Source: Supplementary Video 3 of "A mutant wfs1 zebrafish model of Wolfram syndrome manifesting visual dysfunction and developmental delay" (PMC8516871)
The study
The authors characterise zebrafish lines with nonsense mutations in wfs1a or wfs1b, the two orthologues of the human Wolfram syndrome gene WFS1, comparing them with wild-type AB fish in development, nerve, retina, visual behaviour and fertility.

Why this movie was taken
It is an example of the optokinetic response test, in which eye movements are counted by hand while a black and white grating turns around the fish. The fish was immobilised in a foam holder in tank water and had recovered from anaesthesia before the drum turned. The clip is a cropped part of a 16 rpm (96 degrees per second) run on a 12-month-old fish; the full test turns 30 s clockwise and 30 s anticlockwise. Stereomicroscope with digital camera, 30 frames per second, no fluorescent marker; printed clock 0 to 3.3 s. Scale and direction of rotation are not given. Genotype is not labelled: wild-type, wfs1a mutant or wfs1b mutant (file order may suggest wfs1a, but this is unsure).

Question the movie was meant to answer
Do the eyes move while the grating rotates, and if so how and how often?

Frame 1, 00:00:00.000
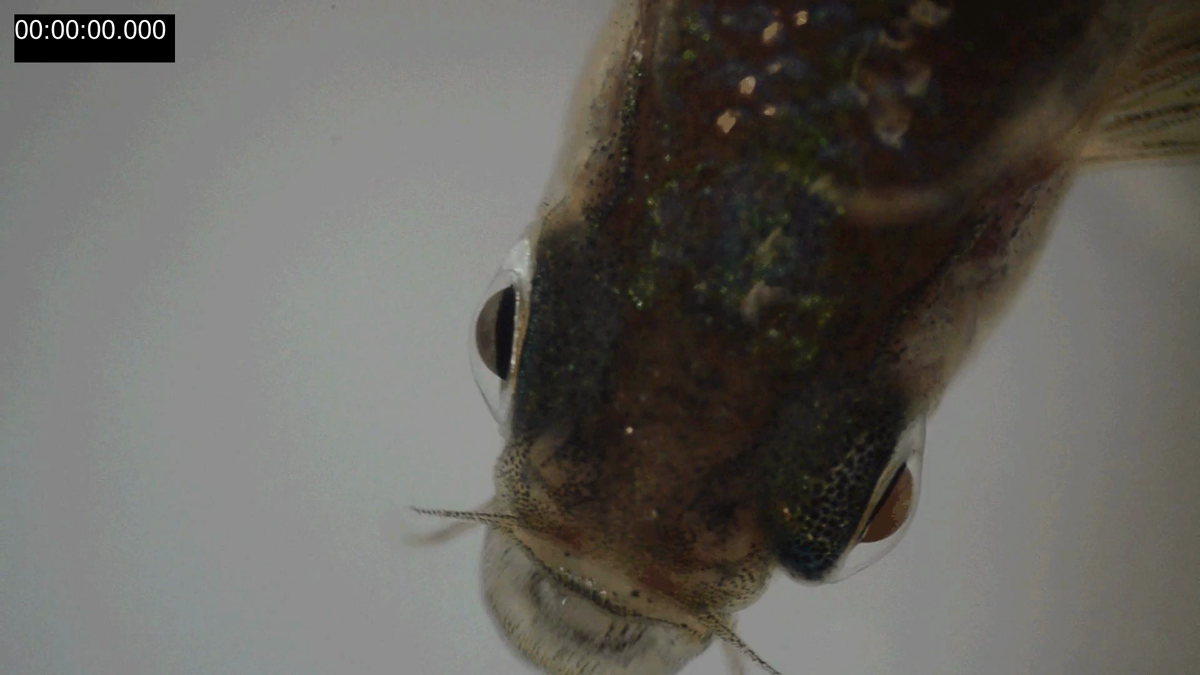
This is the visual reflex circuit of an adult zebrafish, viewed from above with the snout and barbels toward the bottom of the frame. In each lateral eye, the round lens protrudes through the dark pupil beneath the clear cornea, so lens and iris rim can report gaze direction.

In zebrafish generally, photoreceptors pass image motion through bipolar and amacrine cells to direction-selective retinal ganglion cells, whose axons cross in the optic nerves to reach the pretectum. From there, signals reach the abducens and oculomotor nuclei, which drive the lateral and medial rectus muscles. The eyes follow the pattern in a slow phase, then a fast saccade resets them; this holds the image steady on the retina.

The 96 degrees per second grating tests the whole loop under demanding conditions, since a fast stimulus can outrun slow tracking; in other adult zebrafish, contrast sensitivity of this reflex in bright light was best near 8 degrees per second (PMC4349083). Wolfram syndrome, caused by loss of the endoplasmic reticulum protein wolframin, includes optic atrophy, so lost ganglion cell function could weaken the response. The unknown genotype prevents any such attribution here.

At time zero both corneas look clear. The lenses look brownish, probably because they refract light from inside the eye, so their clarity cannot be judged from this side view. Both pupils face outward, without an obvious extreme deviation. The grating itself cannot be made out, and one frame cannot tell whether the eyes are resting or mid-movement.

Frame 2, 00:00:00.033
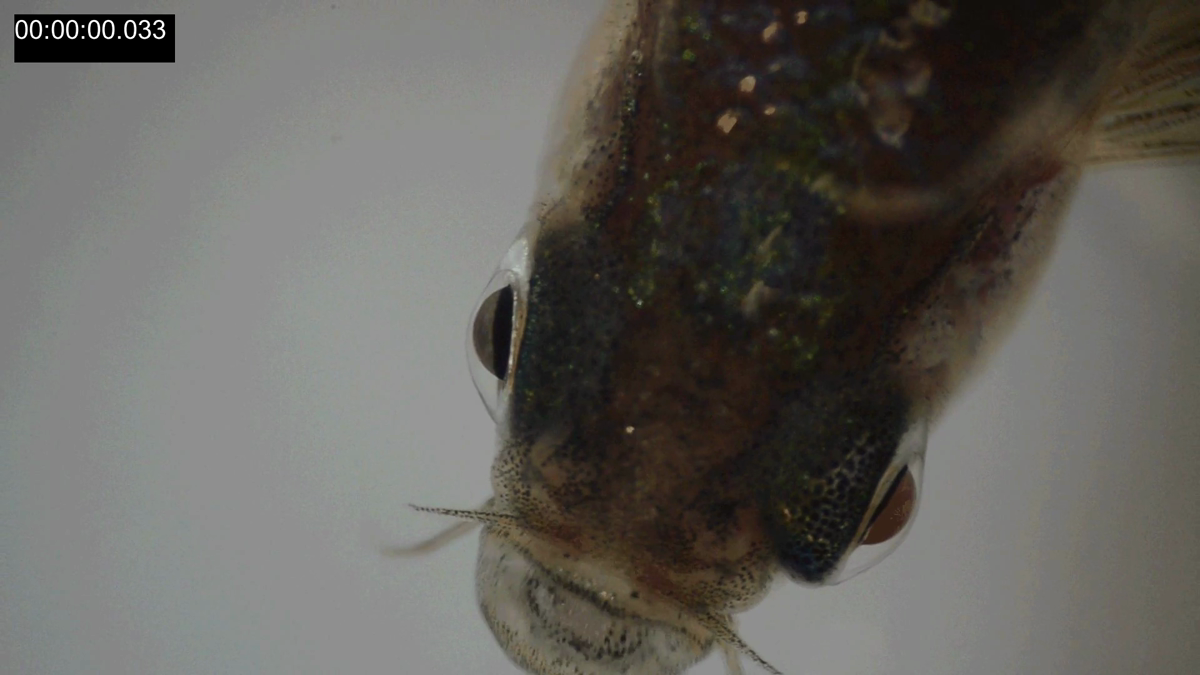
The fish is moving its mouthparts, most likely as part of gill ventilation, while its gaze stays nearly steady. In 33 ms the mouth widens, the long barbel beside it swings outward, and both flanks behind the eyes begin to bulge as the gill covers lift. In teleosts generally, brainstem rhythms drive the jaw and opercular muscles to pump water over the gills. Two frames cannot show a rhythm, so a single jaw movement or a small struggle in the holder is also possible.

The eye facing away from that barbel keeps its iris rim at almost the same angle to the head. On the barbel side, lens and cornea move outward very slightly together without measurable rotation. The skull markings barely move, so the flaring cheek probably pushes this eye outward, rather than a head shift or the rectus muscles.

A large resetting saccade therefore did not occur here. Slow tracking is not excluded: even an eye matching the grating perfectly would turn only about 3 degrees in this time, and a weaker response less.

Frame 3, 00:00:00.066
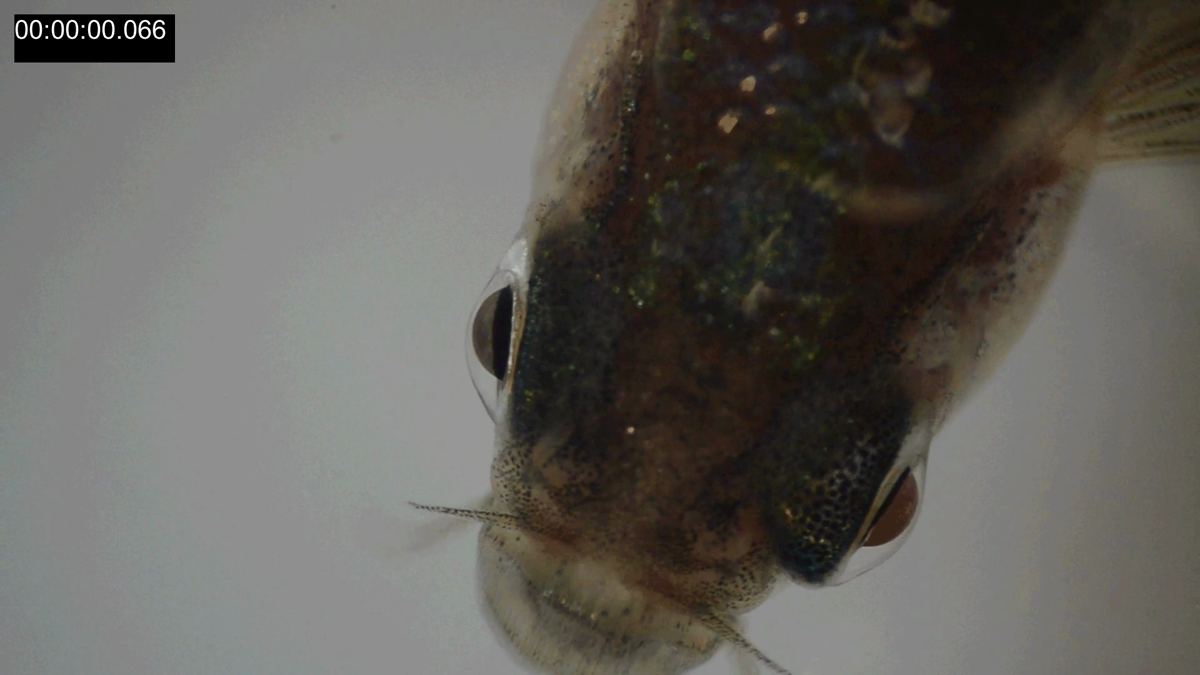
The fish brings its gill covers to the peak of their flare while its lips change to a more closed-looking shape, which strengthens the ventilation reading over a struggle in the holder. The flank on the pectoral-fin side bulges further, the opposite flank stays at the width it has just reached, and the markings on top of the skull stay almost fixed. A sideways body twitch would not leave both sides widened at once.

In teleosts generally, the mouth closes and the buccal floor compresses to push water across the gills, and the opercular chamber lags slightly behind. The flare alongside the lip change fits that handover, though one partial cycle gives no rate.

The eye on the more strongly flaring side moves outward by a hair, lens and cornea together, probably carried by the expanding cheek. That eye has also turned about 1.5 degrees toward the snout since time zero, while the opposite eye has hardly turned. This is a first hint of slow following, but too small and one-sided to separate from movement imposed by the flare. There is no saccade.

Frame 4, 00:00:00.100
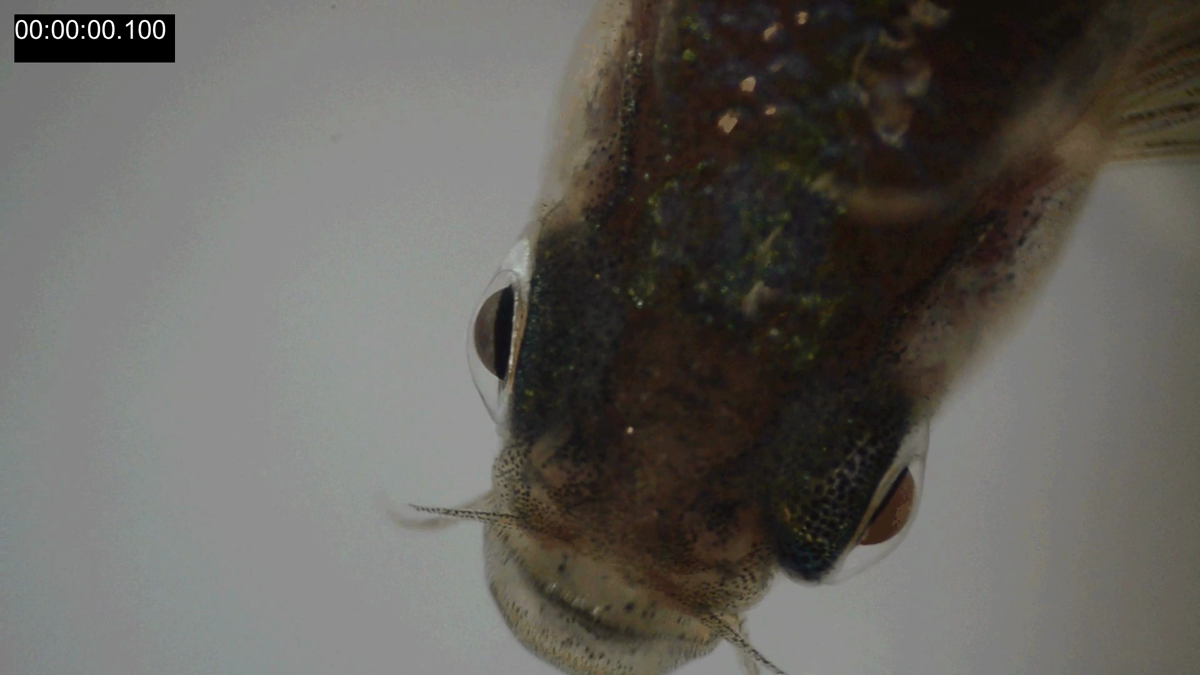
The gill covers are now swinging back in after their flare, so the fish is probably entering the expulsion part of a breath. Both flanks behind the eyes narrow, and the snout outline draws in slightly, while the skull markings stay put. In teleosts generally, adductor muscles pull the opercula inward and force water out past the gills. Flare followed by retraction on both sides makes ventilation much more likely than struggling, although a repeat is still needed to show a rhythm.

Both eyes also settle slightly toward the midline, lens and cornea together. This opposite displacement on the two sides supports the idea that cheek movement carries them passively, since optokinetic tracking should rotate both eyes in the same direction.

Under that passive settling, the fin-side eye keeps turning toward the snout and has now rotated about 2 degrees since time zero, although the flare is reversing. The opposite eye has turned only about half a degree toward the tail. The two directions fit the start of a weak conjugate slow phase. Perfect tracking would have turned the eyes about 10 degrees, so full-speed following looks unlikely in this first tenth of a second.

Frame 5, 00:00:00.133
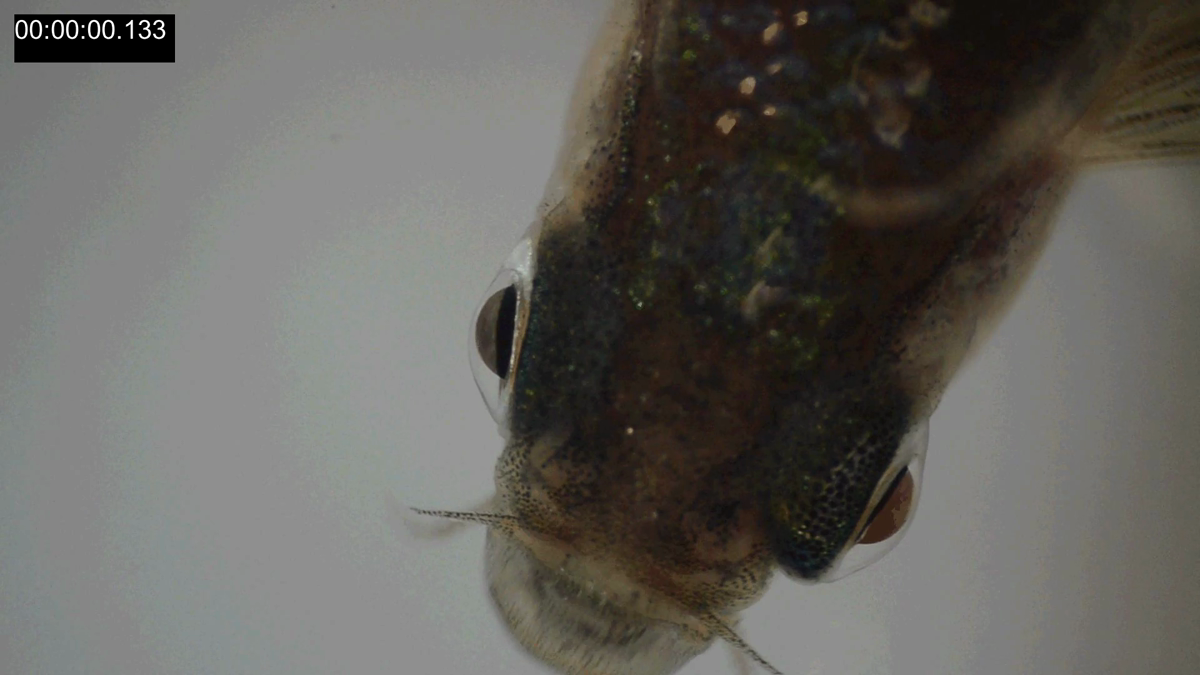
The fish is driving the main part of its expiratory stroke: both gill covers keep swinging inward, and on the pectoral-fin side the cover closes far enough to expose more of the fin base. On that side the inward sweep is larger than in the previous interval, so the opercular muscles are probably still squeezing water out past the gills. The reddish tissue beneath the cover, probably blood-filled gill or its lining, narrows with it.

The lips change at the same time: the dark fold across the mouth disappears and the lip tissue looks paler and blurred. In teleosts generally, the mouth begins to reopen as the opercula finish closing, so this may be the start of the next intake, although the mouth opening itself is not clearly visible from above.

The eyes are now following weakly. The gill covers are back where they were at time zero, yet the fin-side eye has turned about 2.5 degrees toward the snout and the opposite eye about 1.5 degrees toward the tail, against a still skull. A turn in the same rotational sense that outlasts the breath is best explained by the rectus muscles, as in an optokinetic slow phase. Full-speed tracking would have covered about 13 degrees, so this following is much slower than the drum. There is no saccade.

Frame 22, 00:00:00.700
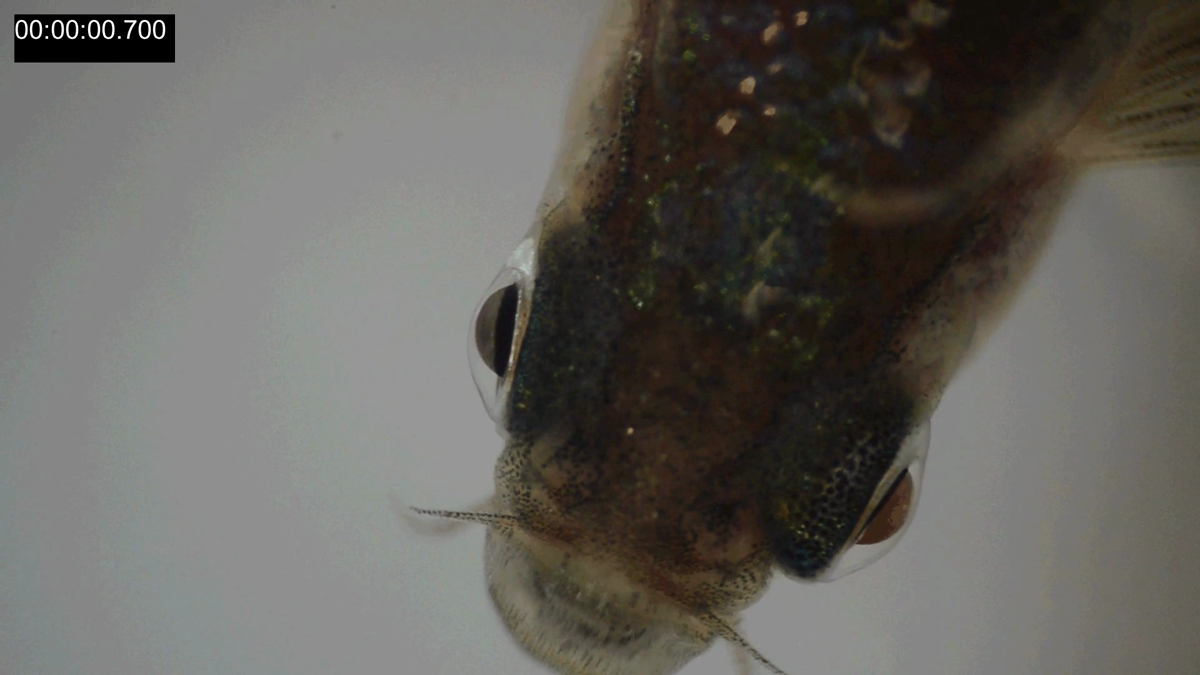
The fish shows a full optokinetic cycle: a slow phase, a fast reset and a second slow phase. The fin-side eye drifts toward the snout and the opposite eye toward the tail until about 0.40 s. Both then flick back within about 0.07 s, by roughly 7 degrees on the fin side and 4 on the other, and drift in the first direction again. The slow phase runs at about 16 to 18 degrees per second in the fin-side eye and 12 in the other, under a fifth of the drum's 96. Retina, pretectum and both eye-muscle nuclei are therefore working together, although much image slip remains. In vertebrates generally, brainstem burst neurons drive such resets and return the eyes to a range where they can follow again. By 0.700 s gaze is within about 2 degrees of where it stood at 0.133 s, because drift and reset nearly cancel.

The fish is also ventilating rhythmically. In each breath the mouth widens, the gill covers flare on both sides and then sweep in, with the mouth leading as expected when the buccal pump feeds the opercular pump. The rate is about seven breaths per second, above the 1 to 6 Hz recorded in other restrained adults (PMC9587047), so arousal from restraint or recent anaesthesia is probably contributing. The eyes ride outward with each flare and settle back, mostly as passive sideways carriage by the cheeks.

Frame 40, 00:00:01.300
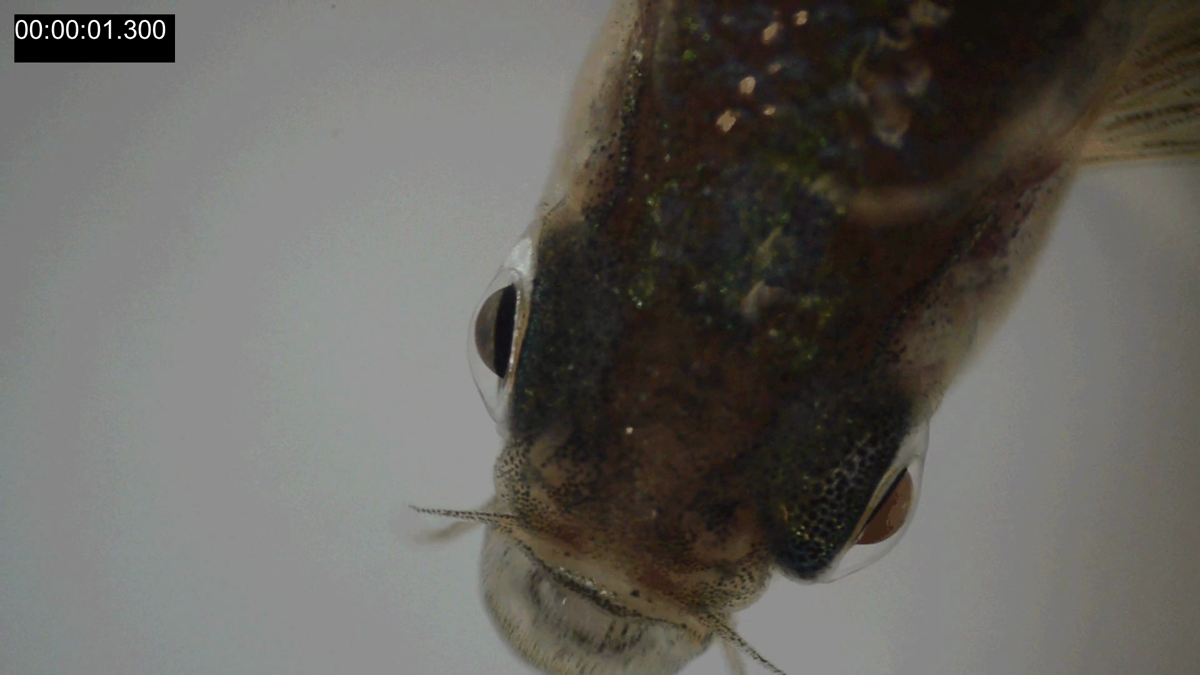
The fish completes another optokinetic cycle, with a larger reset. The fin-side eye drifts toward the snout and the opposite eye toward the tail until about 0.93 s. Both then snap back by about 9 to 10 degrees before 1.033 s, and the slow drift resumes. Because both eyes reset together, a shared command probably reaches the abducens and oculomotor nuclei. In the latest breath alone the fin-side eye turns about 3 degrees toward the snout and the opposite eye 2 toward the tail, against about 13 for full-speed following. The reflex is thus active but slips well behind the drum. At 1.300 s gaze has returned to within about 2 degrees of its angle at 0.700 s, since drift and reset again nearly cancel.

The fish keeps up its fast breathing. The mouth widens, both gill covers flare about one frame later, the lips close, the covers sweep in, and the mouth is widening again by 1.300 s. The seven or so breaths per second are therefore sustained rather than a brief burst; restraint stress or recovery from anaesthesia probably explains the high rate. Both eyes ride outward with each flare and back, but this sideways carriage adds only about half a degree of rotation and cannot produce the resets.

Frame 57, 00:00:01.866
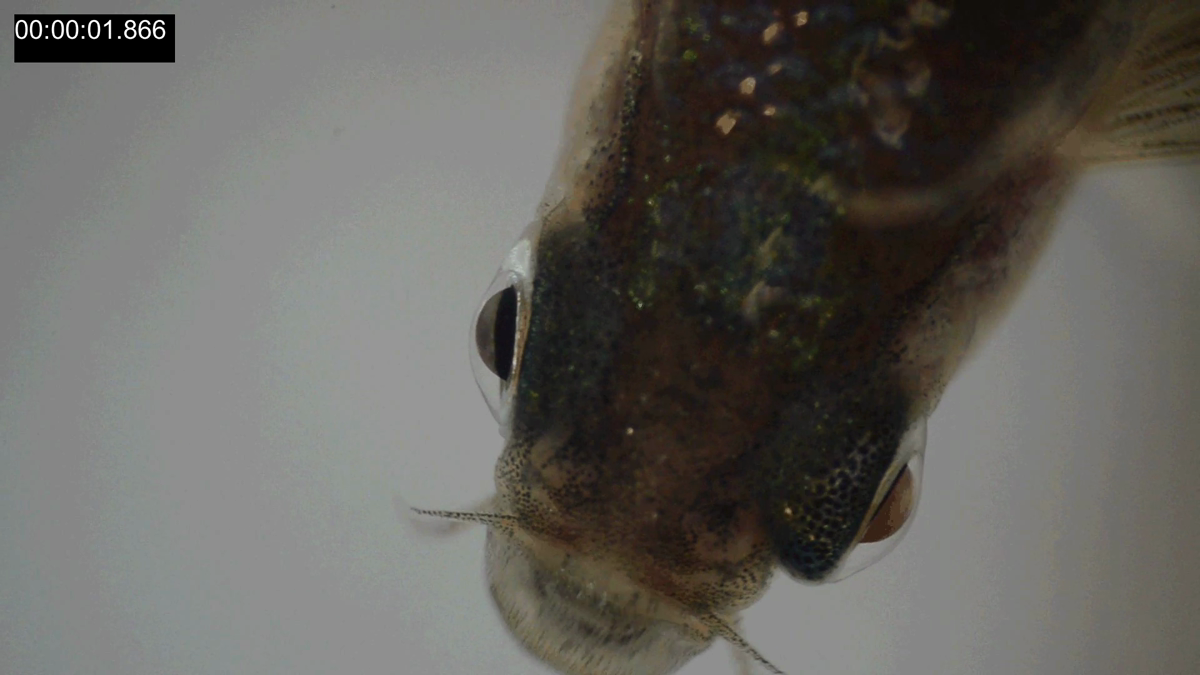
The fish makes its strongest optokinetic reset so far. Both eyes follow slowly until about 1.63 s, then flick back before 1.700 s, by roughly 11 to 13 degrees in the fin-side eye and 10 in the other. The flick averages well over 100 degrees per second, several times faster than the following movement, as expected of a saccade driven by a burst of motor neuron firing. Slow drift then resumes, the fin-side eye toward the snout and the opposite eye toward the tail. At 1.866 s the eyes still lie about 2 to 3 degrees back from their angle at 1.300 s.

The slow phase stays near 17 degrees per second in the fin-side eye and 14 in the other, so following has neither faded nor caught up with the drum. This repeated response makes complete visual loss or an anaesthetic block of the eye muscles poor explanations for the low following speed. A fast stimulus or a partial visual deficit remains possible.

The fish still breathes steadily. The mouth widens, the gill covers flare and then sweep in, and by 1.866 s the mouth has not quite reopened as far as at 1.733 s, so this breath lasts slightly over 0.13 s. The hindbrain pump shows no sign of calming or fatigue.

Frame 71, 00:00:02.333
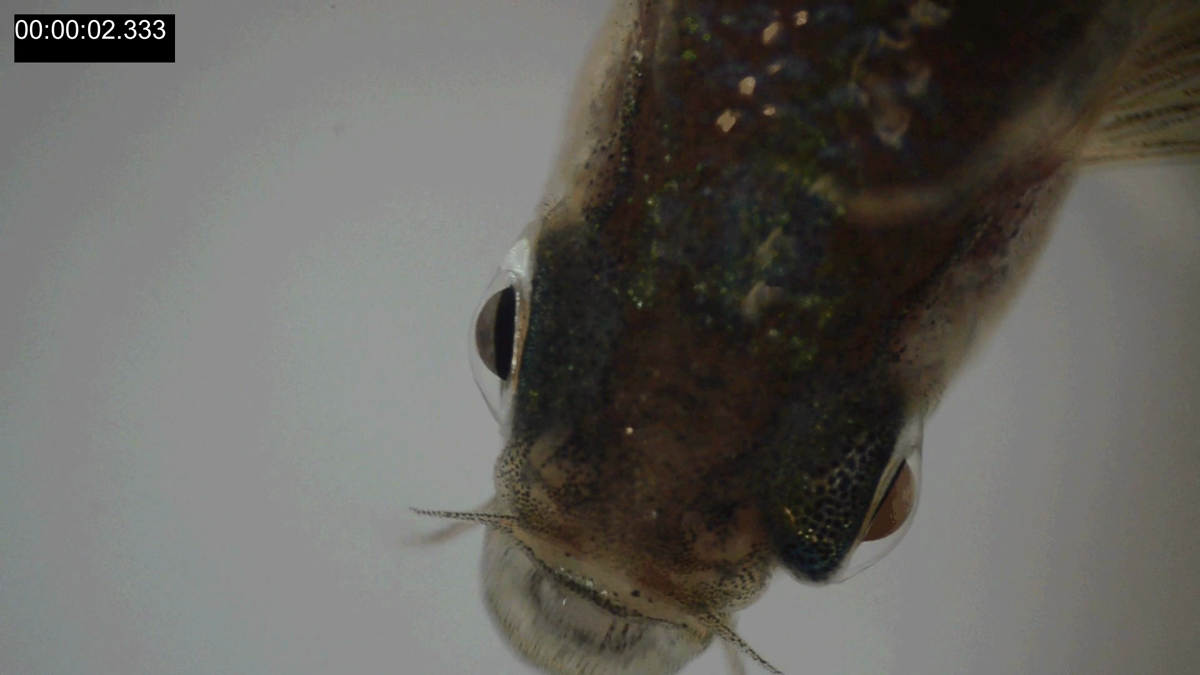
The fish follows the grating slowly, then resets both eyes just before 2.333 s. The fin-side eye drifts toward the snout and the opposite eye toward the tail until about 2.23 s. By 2.300 s the fin-side eye has flicked back by about 10 degrees and the other by about 6. The flick coincides with the gill cover snapping shut, but cover closure is a poor explanation: both eyes rotate in the same sense, whereas other breaths change eye angle by only about half a degree. The reset therefore probably reflects an active saccade that happened during this part of a breath. At 2.333 s the fin-side eye has just begun to settle at its reset angle, and the other is already drifting again.

Slow following runs at roughly 16 to 20 degrees per second, still about a fifth of the drum's speed or less.

The fish keeps pumping water over its gills at an unchanged rate. In the latest breath the mouth widens, the gill covers flare and stay wide while the lips close, and then the covers snap in within about 33 ms. By 2.333 s the lips are opening again. The covers' staying open after the lips close fits opercular suction carrying water across the gills after mouth intake ends, as in other teleosts.

